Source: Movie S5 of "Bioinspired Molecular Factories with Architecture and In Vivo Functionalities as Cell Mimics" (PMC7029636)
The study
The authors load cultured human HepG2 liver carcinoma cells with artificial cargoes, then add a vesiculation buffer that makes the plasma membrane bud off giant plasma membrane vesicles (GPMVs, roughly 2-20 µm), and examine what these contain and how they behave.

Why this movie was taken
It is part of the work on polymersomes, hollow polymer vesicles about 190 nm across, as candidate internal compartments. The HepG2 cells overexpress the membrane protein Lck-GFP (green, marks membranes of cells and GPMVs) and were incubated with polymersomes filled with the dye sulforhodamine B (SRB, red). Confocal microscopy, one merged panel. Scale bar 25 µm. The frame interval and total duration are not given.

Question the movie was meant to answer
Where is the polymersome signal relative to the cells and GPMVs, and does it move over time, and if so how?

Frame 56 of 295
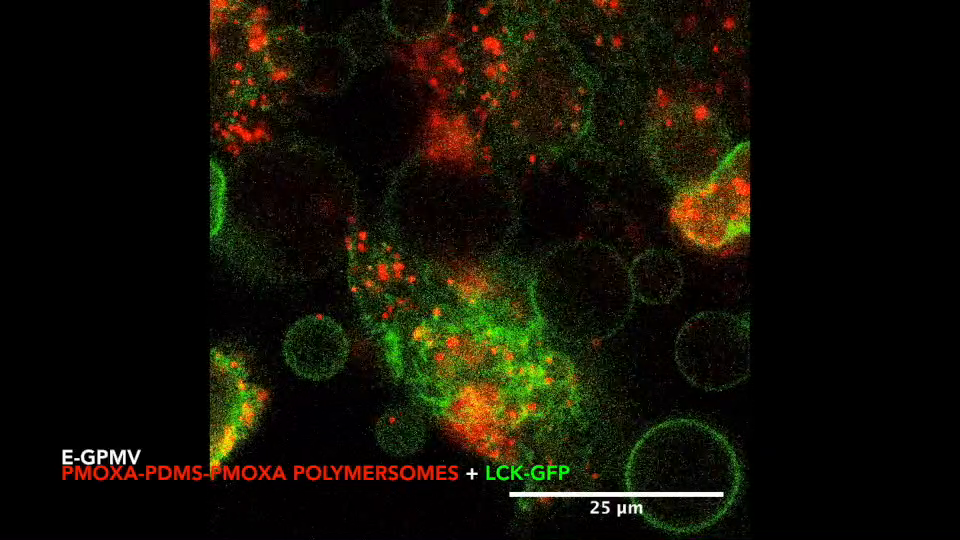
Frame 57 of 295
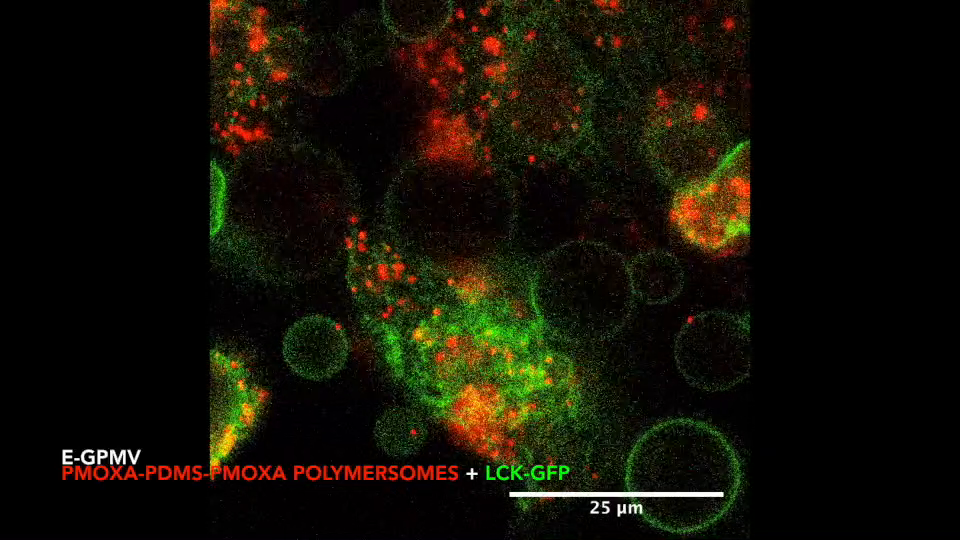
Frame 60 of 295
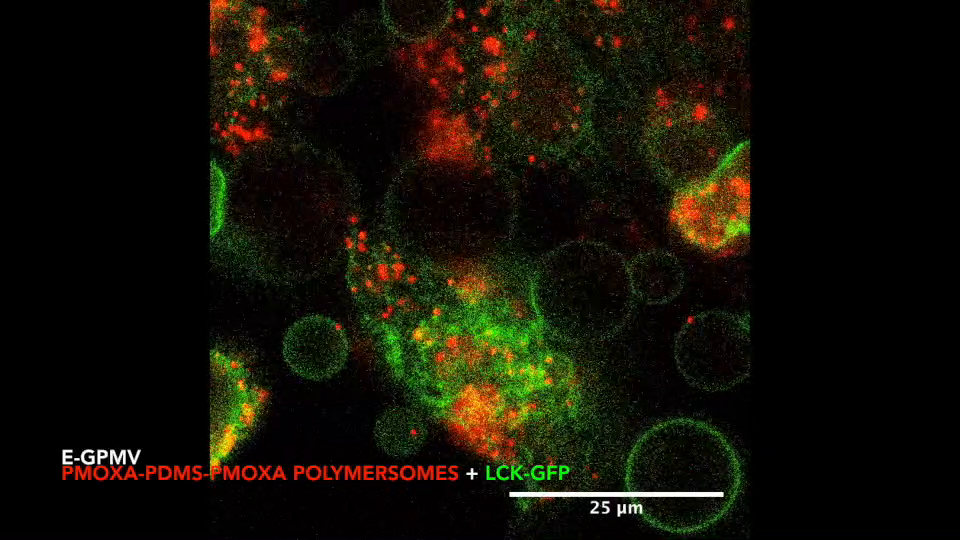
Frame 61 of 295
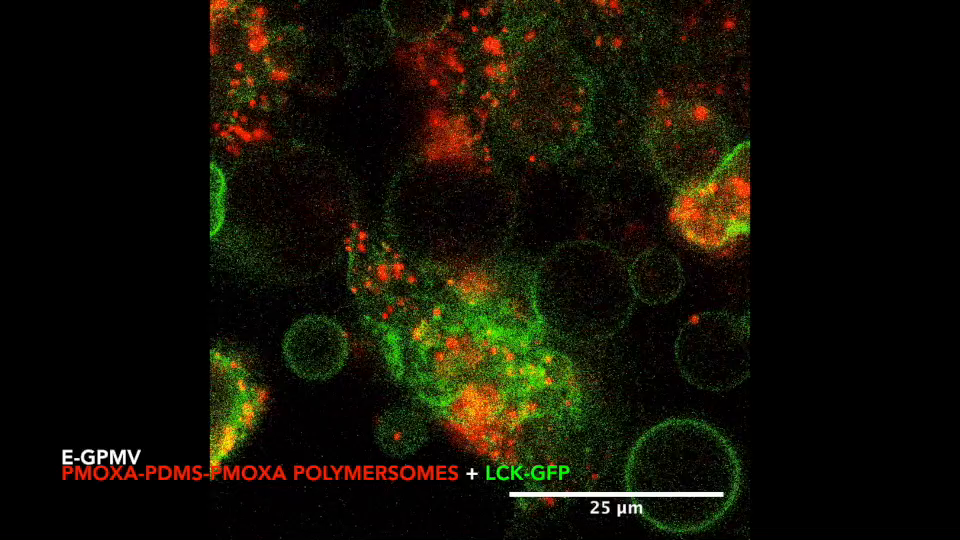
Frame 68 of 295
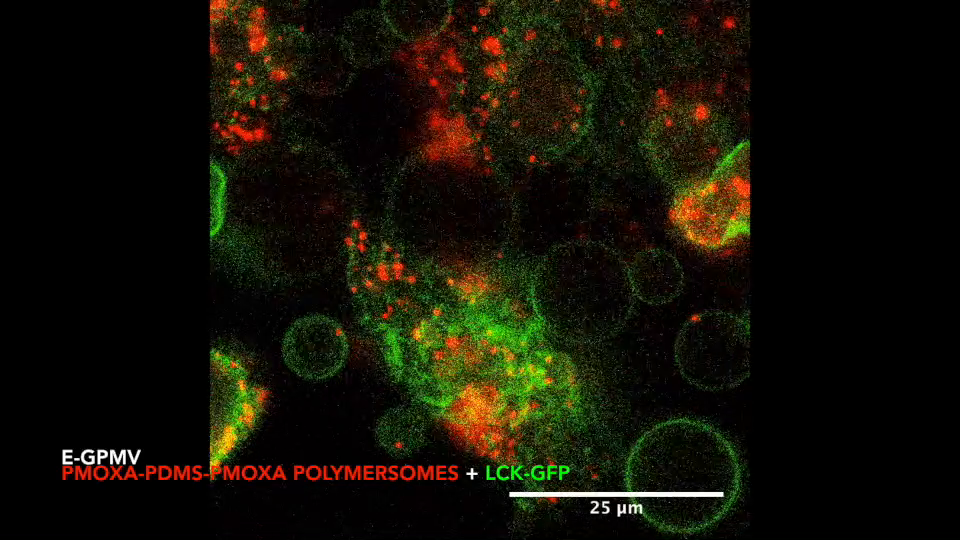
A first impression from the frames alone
Some GPMV-associated polymersomes may sit on the outer face. Seen: on the roughly 7.5 µm GPMV the spot lies on the rim or slightly outside it at several times (frames 61, 70, about 130-144, 293-295) and slightly inside it at others. Separate spots lie clear of any membrane outline (frames 113, 156-181). Inference: with a mobile extracellular pool present, a rim spot need not be encapsulated, and passage across the outline could occur on the outside of a cap. If so, counting rim spots would overestimate loading. Single offsets are close to the resolution limit.

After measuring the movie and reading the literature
Loose particles cast doubt on rim-spot loading
Artificial particles said to be packed inside cell-derived vesicles are also seen drifting between them, so a spot on a vesicle's edge is not proof of loading, but this movie cannot show which side of the membrane the edge spots are on.

The test that would decide this, an impermeant quencher or a calibrated z-stack, does not exist in these movies. What follows is what one confocal plane can and cannot say.

The paper loads HepG2 cells with red polymersomes, makes them shed giant vesicles, and reads red spots moving along vesicle rims as cargo touching the inner face. The first reader asked whether some could be outside.

Seen: loose particles. In eight distinct images between frames 151 and 186 a sharp red spot lies in dark medium, 1.7 to 4.2 µm from the nearest vesicle, with no rim around it in the average image. Similar free spots occur in two of three usable polymersome movies (s005; s009, by eye) and in the liposome movie; Fig. S16 also shows them. A rim spot therefore need not be encapsulated. Whether free spots land on rims was not shown: no landing track is secure.

Measured: rim position, on four vesicles here. The 7 µm vesicle that the reader named has outside offsets at 61, 130-139 and 293, and inside ones at others; mean +0.17 px, SD 2.57, so it decides nothing. The 11.8 µm vesicle averages +1.2 px, about 0.14 µm outward, whichever lateral shift is used. But this rests on four presumed particle runs: the error is 0.21 px with a shift fitted to the same data, 0.53 with none, and 0.67 with the shift read from static cell structure, which points the other way in y. Its north-west side alone is near zero. The 14.7 µm vesicle is outward but blurred and one-sided. The 9.1 µm vesicle is zero to one pixel inward, against the idea. s005 gives only +0.05 µm. An axial colour shift off the equator could imitate the outward mean. Synthetic spots were recovered within 0.1 px, which excludes centroid bias only.

Conclusion: external particles are real (0.95). That some rim spots are outside is an even bet (0.5); that most are is unlikely (0.2). Neither a uniform outward nor the refuting uniform inward offset was found. The paper tests no sidedness in the Methods passages read, and its loading counts come from single planes, so outer spots would inflate them if they exist. The pitfall is known: in PMC3599262 (opened) washed cells kept adsorbed particles that were counted as uptake until quenched. What is left is a new instance in cell-derived vesicles, unproven as to side.

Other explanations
1. All rim spots on the inner face (paper's view). For: the 9.1 µm GPMV is zero to inward (-0.96 px with static-cell shift), one run and the north-west side of the 11.8 µm GPMV are near zero, and the 7 µm GPMV is often inside. Against: outward mean on the 11.8 µm GPMV. About 0.45, together with 3.
2. Lateral red-green shift. Fitted dy is +1.0 px here and +1.4 px in s005 (0.12 and 0.09 µm), but static structures say about -0.5 px. A lateral shift alone cannot push opposite sides outward, yet it decides whether the per-particle spread is small (SE 0.21) or large (SE 0.67).
3. Axial colour shift with an off-equator section: could give about 0.1 µm outward and is not excluded; single plane. 0.25.
4. Free spots inside a dim GPMV: no rim in the mean image and green at medium level. 0.05.
5. Noise, compression, centroid bias: under 0.1 px in synthetic spots; haze is a real problem only at the 7 µm GPMV. 0.05.
6. Free spots are debris or aggregates carrying SRB. Not excluded; their detection strength (47-161) overlaps that of rim spots.

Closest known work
PMC3599262 (opened): 50 and 100 nm silica particles on NCI-H292 cells; particles adsorbed on the membrane inflate uptake, rinsing 'may not be sufficient to remove' them, and trypan blue quenching separates them. Same: surface-bound particles counted as internal, washing not enough. Differs: living cells and silica, not GPMVs and polymersomes, and sidedness was actually tested. PMC7029636 (source, opened): same movie, opposite reading, no sidedness test. PMC3549938 and PMC5751824: search abstracts only, not opened. Left as new: loose SRB particles between GPMVs in this loading system, and the unresolved side of its rim spots. Only three searches were made.

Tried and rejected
Single-frame offsets on the 7 µm GPMV as proof (SD 2.6 px, red haze). First circle fit saturated for two GPMVs, redone. Low threshold in s005 picked up rim noise, raised. Claim of a free-to-rim landing at 151-190: dropped, with a gap at 168 and a 10 µm step at 181-186. My earlier '4 of 5 movies' count: narrowed, since s004 is liposomes and s008 is only a projection. My earlier free-spot distance (up to 9.6 µm) left out four top GPMVs; with them it is 1.7-4.2 µm. My earlier '+0.14 µm, independent of registration' was too strong: the mean is stable but its particle-level error is not. Automatic free-spot test in s008/s009 invalid. Frame interval 2.9 s is given only for Fig. 4C and was not used.

